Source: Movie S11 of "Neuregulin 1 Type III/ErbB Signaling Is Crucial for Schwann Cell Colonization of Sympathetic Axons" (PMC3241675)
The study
The authors culture superior cervical ganglia from mouse embryos on collagen gel, in serum-free medium with nerve growth factor (NGF, 30 ng/ml) to support axon growth. They use time-lapse imaging, drugs and a mouse mutant to test what neuregulin 1/ErbB signalling does in Schwann cell migration, proliferation and survival.

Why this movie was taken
It is the control for a companion movie of a ganglion lacking neuregulin 1 type III. The explant comes from a control littermate (E16.5–18.5; exact genotype not stated) and received no inhibitor. Single greyscale panel; no fluorescent marker is mentioned and it looks like transmitted light, so cell types are not colour-coded. Imaging began on the day of explantation (day in vitro 0) and lasted 6 days, one frame every 20 min (426 frames, about 142 h). Scale bar 100 µm. No clock is printed, and the paper does not say where the ganglion lies relative to the field.

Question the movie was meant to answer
How do axons and Schwann cells of a control ganglion behave on the gel over six days, as a reference for the mutant?

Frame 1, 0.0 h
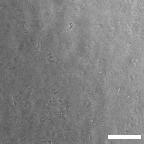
The superior cervical ganglion packs sympathetic neurons together with the Schwann cells and satellite glia that surround them. Explanting it cuts its axons, so the neurons must regrow them. NGF acting through TrkA keeps these neurons alive and drives growth cones out over the collagen, and Schwann cells normally follow, using the axons as their track. In peripheral nerves generally, neuregulin 1 type III stays tethered in the axon membrane and activates ErbB2/ErbB3 on Schwann cells that touch it, supporting their survival, division and migration. Because the medium is serum-free, glia probably depend heavily on such axon-derived signals. This control ganglion should keep that contact signal, so its timing of axon arrival, glial migration and glial number sets the baseline for the mutant.

At the start, neither axons nor glia have reached this patch of gel: the frame shows only faintly textured collagen, without recognisable fibres, growth cones or spindle-shaped cell bodies. The few small specks could be debris or gel irregularities, and very fine processes could escape detection at this resolution. The ganglion itself is not visible, so it presumably lies outside the field, and the direction from which axons will come is still unknown.

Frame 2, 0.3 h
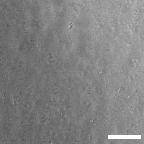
The gel in this field is still unoccupied twenty minutes on: no axon, growth cone or glial cell has entered, and the faint differences in texture are no larger than compression noise. The few refractile specks have stayed in place, which fits debris or gel irregularities better than migrating cells, although a stationary cell cannot be excluded on so short an interval.

That is expected this early. Sympathetic axons in culture typically advance tens of micrometres per hour, so a growth cone already here could have moved visibly by now, but freshly cut neurons probably first have to reseal, rebuild growth cones and cross whatever gel separates the ganglion from this field. Any such regrowth is happening out of view. The empty gel therefore says nothing yet about neuregulin signalling; it only sets the starting point for timing the arrival of axons and then glia.

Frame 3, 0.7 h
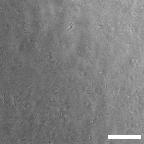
Neither axons nor glia have entered this patch of gel forty minutes into the recording. No line lengthens across the collagen and no spindle-shaped body appears; the refractile specks keep their places, and the slight changes in texture between frames have no consistent direction and stay within compression noise, so they are not evidence of growth cones exploring.

The specks' continued immobility makes debris or gel irregularities somewhat more likely than migrating cells. The neurons, out of view, are probably still recovering from axotomy and rebuilding growth cones, or their axons are still crossing the gel between ganglion and field; the movie cannot separate these. The lack of glia is equally uninformative about neuregulin 1 type III, because a signal tethered to the axon membrane cannot act here before axons arrive.

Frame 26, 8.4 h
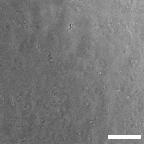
Neither axons nor glia have reached this patch of collagen after more than eight hours. No fibre lengthens across the gel and no spindle-shaped cell enters, and the short streaks and rings that sharpen or fade stay in place without extending, as gel texture or compression would.

The refractile specks have now held position for hours, long enough for a migrating Schwann cell to have shifted visibly, so debris or gel irregularities are the likelier reading.

The delay is informative only about distance and recovery. At the tens of micrometres per hour typical of sympathetic axons, eight hours could carry a growth cone a few hundred micrometres, so the ganglion probably lies well away, its cut neurons started regrowing late, or both. No glial cell has crossed this gel ahead of the axons, which is compatible with axon-dependent migration but does not test it, since glia may simply not have had time to get here.

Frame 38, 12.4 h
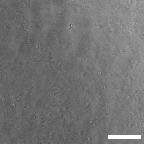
Axons and glia are still absent from this patch of collagen at 12.4 h. No process lengthens across it over these four hours, no spindle-shaped body enters, and the persistent specks keep their positions. A single bright point appears at 11.0 h and is gone by the next view; it leaves no track, so it is more likely drifting debris than a migrating cell.

A growth cone moving at typical sympathetic speeds would have covered roughly a hundred micrometres or more in this time, a good fraction of the field, so axons thick enough to resolve have probably not arrived. Single unbundled axons are thin and could be lost in the compression. Regrowth, if under way, is therefore still nearer the ganglion, out of view. With no visible axons here to carry neuregulin 1 type III, the empty gel still says nothing about how glia respond to it.

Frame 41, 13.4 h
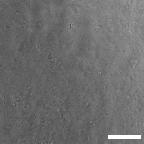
The gel in this field remains unoccupied at 13.4 h: no axon lengthens across it, and no growth cone or spindle-shaped glial cell enters from any side. The refractile specks stay where they were, and the small rings and streaks that sharpen or fade do so in place, within the flicker between neighbouring frames, so they give no evidence of cells exploring the collagen.

One more hour adds little. A sympathetic growth cone would typically cover only tens of micrometres in that time, so an outgrowth front could have advanced substantially closer to this patch and still be out of view, and single fine axons might escape detection here. The cut neurons have probably begun regrowing by now, as sympathetic explants in NGF generally do within the first day, but this field cannot show it. The wait still bears on distance and regrowth, not on glial responses to neuregulin.

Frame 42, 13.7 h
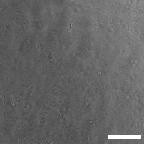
Neither axons nor glia have visibly entered this patch of collagen in the twenty minutes to 13.7 h. No process lengthens across the gel and no spindle-shaped body appears. The persistent specks hold their places, and the faint textures that come and go beside them show no consistent direction, so they are flicker and not growth cones probing the surface.

A sympathetic growth cone would typically advance only about ten to twenty micrometres in this time, a small fraction of the scale bar, so the unchanged field does not suggest that regrowth has stalled. The neurons are probably extending axons somewhere between the ganglion and this field, out of view. Until those axons arrive, this patch offers glia no visible track and no local source of membrane-tethered neuregulin 1 type III, so their absence still cannot be read as a response to that signal.

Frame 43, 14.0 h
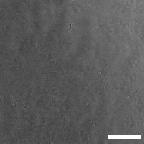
No axon or glial cell has visibly entered this patch of collagen by 14.0 h. The persistent specks stay in place, and the fine texture around them is rearranged without any line lengthening or spindle-shaped body appearing. The field is slightly darker overall, but that shift is diffuse and follows no cell outline, so it reports illumination and not cells arriving.

Twenty minutes is too short to separate slow regrowth from a front that is still distant. The cut neurons are probably extending axons out of view, with Schwann cells still in or near the ganglion, but nothing here shows either. The empty gel adds only a slightly later lower limit for when axons thick enough to resolve reach this field, and it leaves the glial response to neuregulin untested.

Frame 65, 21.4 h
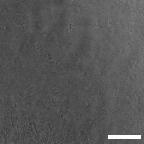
The first regrowing axons are probably now reaching this patch of collagen. Fine, roughly parallel streaks, some forking or crossing, occupy one corner of the field at 21.4 h and run inward from its edge. That edge showed only faint texture until about 19 h and weak streaking at 20.1 h. The streaks then spread tens of micrometres inward in little over an hour, a pace that fits sympathetic growth cones. Unlike the earlier flicker, they are clustered and share a direction, although compression blurs single fibres and later growth must confirm them.

If they are axons, the ganglion probably lies beyond that edge, and the neurons have rebuilt growth cones and are extending many thin processes side by side, presumably under NGF/TrkA drive. No spindle-shaped glial body is recognisable among them, so the axons seem to lead. They would be the first local source of membrane-tethered neuregulin 1 type III, and a track for Schwann cells that may follow.

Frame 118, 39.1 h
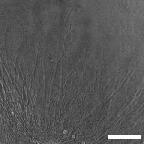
The neurons have now clearly regrown, confirming that the earlier streaks were axons. They extend as a fan that spreads away from the edge where it first appeared, so the ganglion probably lies just beyond that edge. The main front advanced about 200 µm in 17.7 h, roughly 12 µm/h, slower than I assumed earlier. A central group runs ahead and has almost crossed the field, and a separate set on the far flank became clear by about 30 h.

More axons fill in behind the leaders, and by 36–39 h some fibres look straighter and coarser. This probably reflects later axons adhering to earlier ones and fasciculating, with NGF sustaining the growth.

Axons lead this outgrowth: no spindle-shaped Schwann cell is recognisable along the distal fibres. A few round refractile bodies near the ganglion side, one apparently displaced tens of micrometres since 24 h, could be glia, other migrating cells or dying cells. Dense texture at the base could hide flattened glia. The axonal track, with any type III neuregulin it carries, is now in place.

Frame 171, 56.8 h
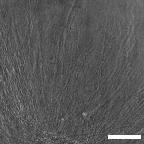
The neurons keep lengthening their axons and adding new ones, so the fan now covers most of the field. The central leaders cross the far edge by about 41 h, and the flanking groups extend well over 100 µm and fill much of the gap behind them. The leaders keep nearly the same path, which fits later axons adhering to pioneers under NGF support.

Cells now travel on this track. On the dense flank an elongated body lying along the fibres rounds up briefly at 50.1 h, and from there a body moves about 180 µm outward in 6.5 h, near 28 µm/h and faster than the axon front had advanced. It is probably a Schwann cell: in NGF-treated explants of this ganglion, many Schwann cells migrate outward along the axons (PMC3445819). Type III neuregulin would favour this, but nothing here reports it. An elongated body also stays behind, so a division is possible, although no daughter pair is separated.

Two round refractile bodies near the ganglion behave differently. One shifts about 50 µm outward by 47 h and then stays within about 25 µm; the other wanders along the base before moving about 50 µm outward between 51 and 57 h. They remain round, so they may be other or dying cells.

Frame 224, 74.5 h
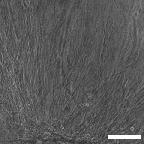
Probable Schwann cells now migrate outward through the fan while the axons fill its last sparse gaps. On the dense flank an elongated, fibre-aligned body covers about 190 µm between 59 and 65.5 h, near 28 µm/h, and rounds into a ring near the far edge. Nearer the centre another moves about 130 µm in 7 h, and on the opposite flank one crosses some 250 µm between 63 and 75 h. The fibres themselves barely shift, so these are bodies moving on a stationary track, as expected of glia following axons that present type III neuregulin, although no marker confirms identity. Movement is not one-way: one distal body drifts slightly back and then out again before rounding at 66.5 h.

A cell probably divides on the opposite flank. Two adjoining rings, each about 13 µm across, stand side by side at 61.5 h where nothing distinct lay forty minutes earlier, fade by 61.8 h, and are followed by aligned segments nearby. Serum-free culture therefore probably does not stop proliferation among the axons.

The larger refractile body near the base drifts about 40 µm outward by 66 h and then hovers; the smaller shifts about 20 µm back toward the ganglion by 60-61 h and is lost. Their wandering differs from the aligned migration.

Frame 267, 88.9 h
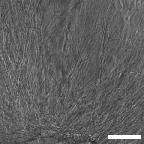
Probable Schwann cells keep moving along the settled axon scaffold, and many now round up within the distal fan. Along the central fascicle a group of bodies advances about 60 µm from 75 to 80.5 h. At 78.5-78.9 h up to three ring-like bodies stand on or beside it, and at 80.9 h a cluster of small round bodies appears. One body then leaves outward at about 22 µm/h and crosses the far edge by about 85 h. A two-lobed body appears on the opposite flank at 79.5 h, and single rings at 76.5 and 82.5 h. Each lasts one or two frames, as expected of glia rounding to divide and re-spreading on the axons. The cluster could instead be a fragmenting cell, since daughters cannot be followed.

Most moving detail travels away from the ganglion, although at least one body on the dense flank probably moves back. The axons keep their layout and the main fascicles sharpen by 87-89 h, as neighbouring axons adhere or glia align along them. Axonal type III neuregulin would support both glial survival and division here, but the movie does not report it.

A refractile body, or successive ones, hovers within about 30 µm in the proximal fan. The dense edge near the ganglion creeps about 15 µm outward.

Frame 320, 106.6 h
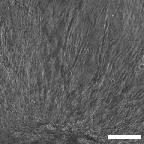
A probable Schwann cell migrates along the axons and divides on them. An elongated body beside a central fascicle moves about 60 µm outward between 92 and 100.6 h, roughly 6 µm/h, and rounds into a ring about 13 µm across at 100.9 h. At 101.3 h two adjoining rings lie along the fibre axis in its place, and by 101.6 h only slender aligned bodies remain. Rounding, splitting and re-elongation within forty minutes fit mitosis far better than death. Axonal type III neuregulin is a likely mitogenic and survival signal, though neither it nor glial identity is reported here.

Other rounded bodies appear for one or two frames at 92.9, 94.2, 100.3 and 102.9 h, so rounding is widespread in the distal fan; some may be deaths, and a string of small bright bodies at 96.6-96.9 h could be fragments. Most moving detail still travels away from the ganglion while the fibres keep their courses. On the flank beyond the centre, a compact body starts along a fascicle from about 103 h.

The dense edge near the ganglion creeps only about 10 µm outward, a slow continuation and not a sudden spread. It could be the explant flattening or a sheet of glia or fibroblasts.

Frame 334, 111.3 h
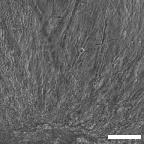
Cells in the tract keep changing shape as the axons hold their layout. On the flank beyond the centre, fibre-aligned segments give way to a ring about 13 µm across at 106.9 h, which opens at 107.3 h and is replaced by aligned segments at 107.6 h. A probable Schwann cell has rounded up and re-spread on its axons; whether it divided is not clear, because no pair is separated. A rounded body near that flank's edge is gone by 108.3 h, fate unknown. A similar ring with a dark centre appears on a central fascicle at 111.3 h, where only a faint outline was present twenty minutes earlier.

Migration continues as well. The compact body on the neighbouring fascicle moves on outward and leaves across the far edge by about 110 h, at roughly 8 µm/h. At the base of that fascicle, a bright elongated body persists within roughly 15 µm, so some cells stay settled on axons, where type III neuregulin could support them, although a thickened fascicle remains possible.

Fibres diverging around a smoother, V-shaped gap in the distal fan become more distinct by 110.6 h, probably as axons gather into bundles. The granular base does not visibly advance.

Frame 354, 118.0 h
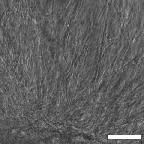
The axons keep their tract and probably go on tightening it, while cells still travel along it. A body on the fascicle beside the central one moves about 85 µm outward from 112 to 117 h, near 17 µm/h, and reaches the far edge. Its speed and its path along the fibres fit a Schwann cell migrating on axons that carry type III neuregulin, although no marker identifies it. The overall outward flow of detail is slower than before, which could mean slower glia, crowding on the axons, or moving cells becoming harder to see in dense texture.

The rounded body on the central fascicle is already gone by 111.6 h, after a single frame, leaving only fibre-aligned texture. A quick return to an aligned shape is more likely than lingering death, but a departure or an unresolved division remains possible.

The neighbouring fascicle becomes traceable as a nearly continuous line back toward the ganglion by 117-118 h, as expected if axons adhere along it. The V-shaped gap loses part of its outline after about 115 h as aligned texture covers it, though one arm stays darker. New axons or glia lying along them have probably filled the rest. The elongated body on the neighbouring fascicle merges with a straight fibre by 118 h. The granular base does not clearly advance.

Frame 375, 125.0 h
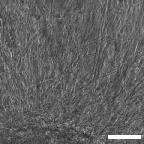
The axons keep the same fan, while moving detail within it still drifts mostly away from the ganglion. That bias, without a matching shift of the fibres, fits glia creeping outward among axons bearing type III neuregulin. The flow is slow, a few micrometres per hour, and the texture is too dense to follow any one cell across the interval.

A ring with a dark centre, about 13 µm across, appears beside the smooth distal gap at 120.0 h and is gone twenty minutes later. A Schwann cell rounding briefly on the axons would look like this, but no daughter pair is seen, and death or passage through focus cannot be excluded.

One central fascicle holds its course and stands out as parallel lines at 125 h, as a stable bundle of adhering axons should. Its neighbour, nearly continuous at 118 h, becomes hard to trace by 125 h, so that tightening was not lasting, or focus and compression now hide it. The elongated body merging with a straight fibre loses its outline by about 120 h and does not return; a Schwann cell could have flattened or moved along the axons, which weakens the case for a settled cell there. Isolated bright points elsewhere come and go without a track.

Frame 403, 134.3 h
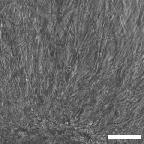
The axons keep their fan and go on rearranging locally, while a few cells probably round up or elongate among them. The fascicle beside the central one, which I had as hard to trace at 125 h, shows again as a dark oblique line from about 129.7 to 132.7 h. Its earlier loss was therefore probably focus or a temporary change in how the axons lie, not lasting unbundling.

A ring-like refractile body about 20 µm across appears beside that fascicle by 132.7 h and stays within a few micrometres to 134.3 h. It could be a Schwann cell rounding for division or dying, or another cell that has moved in; neither daughters nor fragments are visible.

On the dense flank, two bright segments lie along one fibre path from 131.3 h on. They fit elongated glia contacting axonal type III neuregulin, or a thickening bundle. The granular base does not clearly advance.

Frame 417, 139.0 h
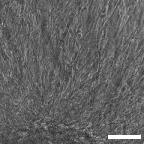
The axons hold their fan while the central region keeps rearranging locally, without a net advance of axons or of the granular base. One central fascicle keeps its course throughout. Its neighbour sharpens into a long oblique line at 136.7-137.4 h, but by 138.4-139 h only a short stretch remains, beside a curved outline enclosing fibre-like texture. Axons there may be separating and rejoining around a small territory, or a flattened cell may be lifting them; a focus change could also contribute.

The ring-like body is no longer distinct by 135 h. A bright granular body lies about 20 µm away, slightly toward the ganglion, at 136 h and remains nearby at 136.7 h. It could be the same cell moving or changing shape, but the gap breaks continuity, and no daughter pair is resolvable. Another refractile body stands out farther distally by 139 h. The two bright segments on the dense flank no longer form a recognisable pair, weakening my case for settled glia there.

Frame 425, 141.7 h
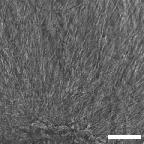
The axons keep their fan to the end of the recording, while cells probably still move and change shape within it. The central fascicle holds its course, but the curved outline beside it is gone by 141.7 h, replaced by oblique fibres. The territory it enclosed was therefore temporary, or a focus effect.

A small granular body next to the bend in that fascicle stays within about 10 µm and gains contrast by 140.0-140.4 h, then fades. A Schwann cell briefly rounding and re-flattening on its axons would fit, but neither daughters nor fragments are visible. Nearer the ganglion, a granular patch becomes conspicuous at 141.4 h and more diffuse twenty minutes later, perhaps motile glia among the fibres. A ring-like body at 140.0 h and a bright point at 140.4 h leave no track.

The granular base does not advance. For the mutant comparison, this control shows robust axon regrowth, a lasting scaffold, and cells that migrated outward along it and in places appeared to divide. Those cells are probably Schwann cells, but without a marker the movie leaves their identity, total number and dependence on type III neuregulin open.

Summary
Sympathetic neurons survive and regrow cut axons under NGF. In peripheral nerves generally, type III neuregulin on those axons signals by contact to ErbB receptors on Schwann cells, so axons can serve as both track and support.

The gel stayed empty for about 19 h, while regrowth was presumably under way out of view. Fine processes entered from the ganglion side by 20–21 h, and by 39 h axons formed a fan whose main front had advanced at about 12 µm/h. Central leaders crossed the field by about 41 h, the flanks followed, and later axons filled most gaps by 74 h. The fan then kept its layout to 141.7 h.

Axons led and cells followed. From about 50 h, elongated bodies aligned with the fibres moved outward, the clearest at about 6–28 µm/h, while the fibres stayed nearly still. Bodies also rounded up for one or two frames throughout the distal fan, and at 100.9–101.6 h one rounded, split into two and was replaced by slender aligned bodies. They are probably Schwann cells, which migrate along axons in such explants (PMC3445819), but nothing here labels them. After about 112 h the outward flow slowed, or became harder to see.

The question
The movie largely answers it for this one explant. The empty gel at 0 and 13.4 h, the broad fan at 56.8 h and dense coverage at 111.3 and 141.7 h show robust, lasting outgrowth. The tracked bodies show that cells colonise the distal axons from about the third day, travelling mostly away from the ganglion, with at least one probable division.

As a reference this is informative: in the companion mutant film, axons also grow, but comparable outward tracks are not evident after 57 h and fibre texture drifts slowly toward the ganglion. One unlabelled explant per genotype, with different focus and contrast, cannot establish glial number, survival or neuregulin dependence.

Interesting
1. Bodies moved outward at different speeds, from about 6 to 28 µm/h, and single ones sped up, paused or turned back. Fast bodies may follow bare axons and slow ones crowded axons, or different cell types may mix. I am sure of the movement, moderately sure it is glial; a Sox10 or S100 reporter with sparse axon labelling would separate these.

2. Round, dark-centred bodies about 13 µm across appear and vanish within 20–40 minutes, with twin rings at 61.5 and 101.3 h. The second sequence is very probably a division; many of the single rings may be too, but some could be dying cells. A nuclear reporter with a death dye, imaged every few minutes, would distinguish them and give rates.

3. A textured boundary enters at the base by about 65 h, creeps roughly 40 µm outward by 111 h and then stays within several micrometres to the end. The explant may have spread and stopped, or a sheet of glia or fibroblasts may have formed. My confidence in the cause is low; staining for Sox10, fibronectin and neurofilament would identify it.

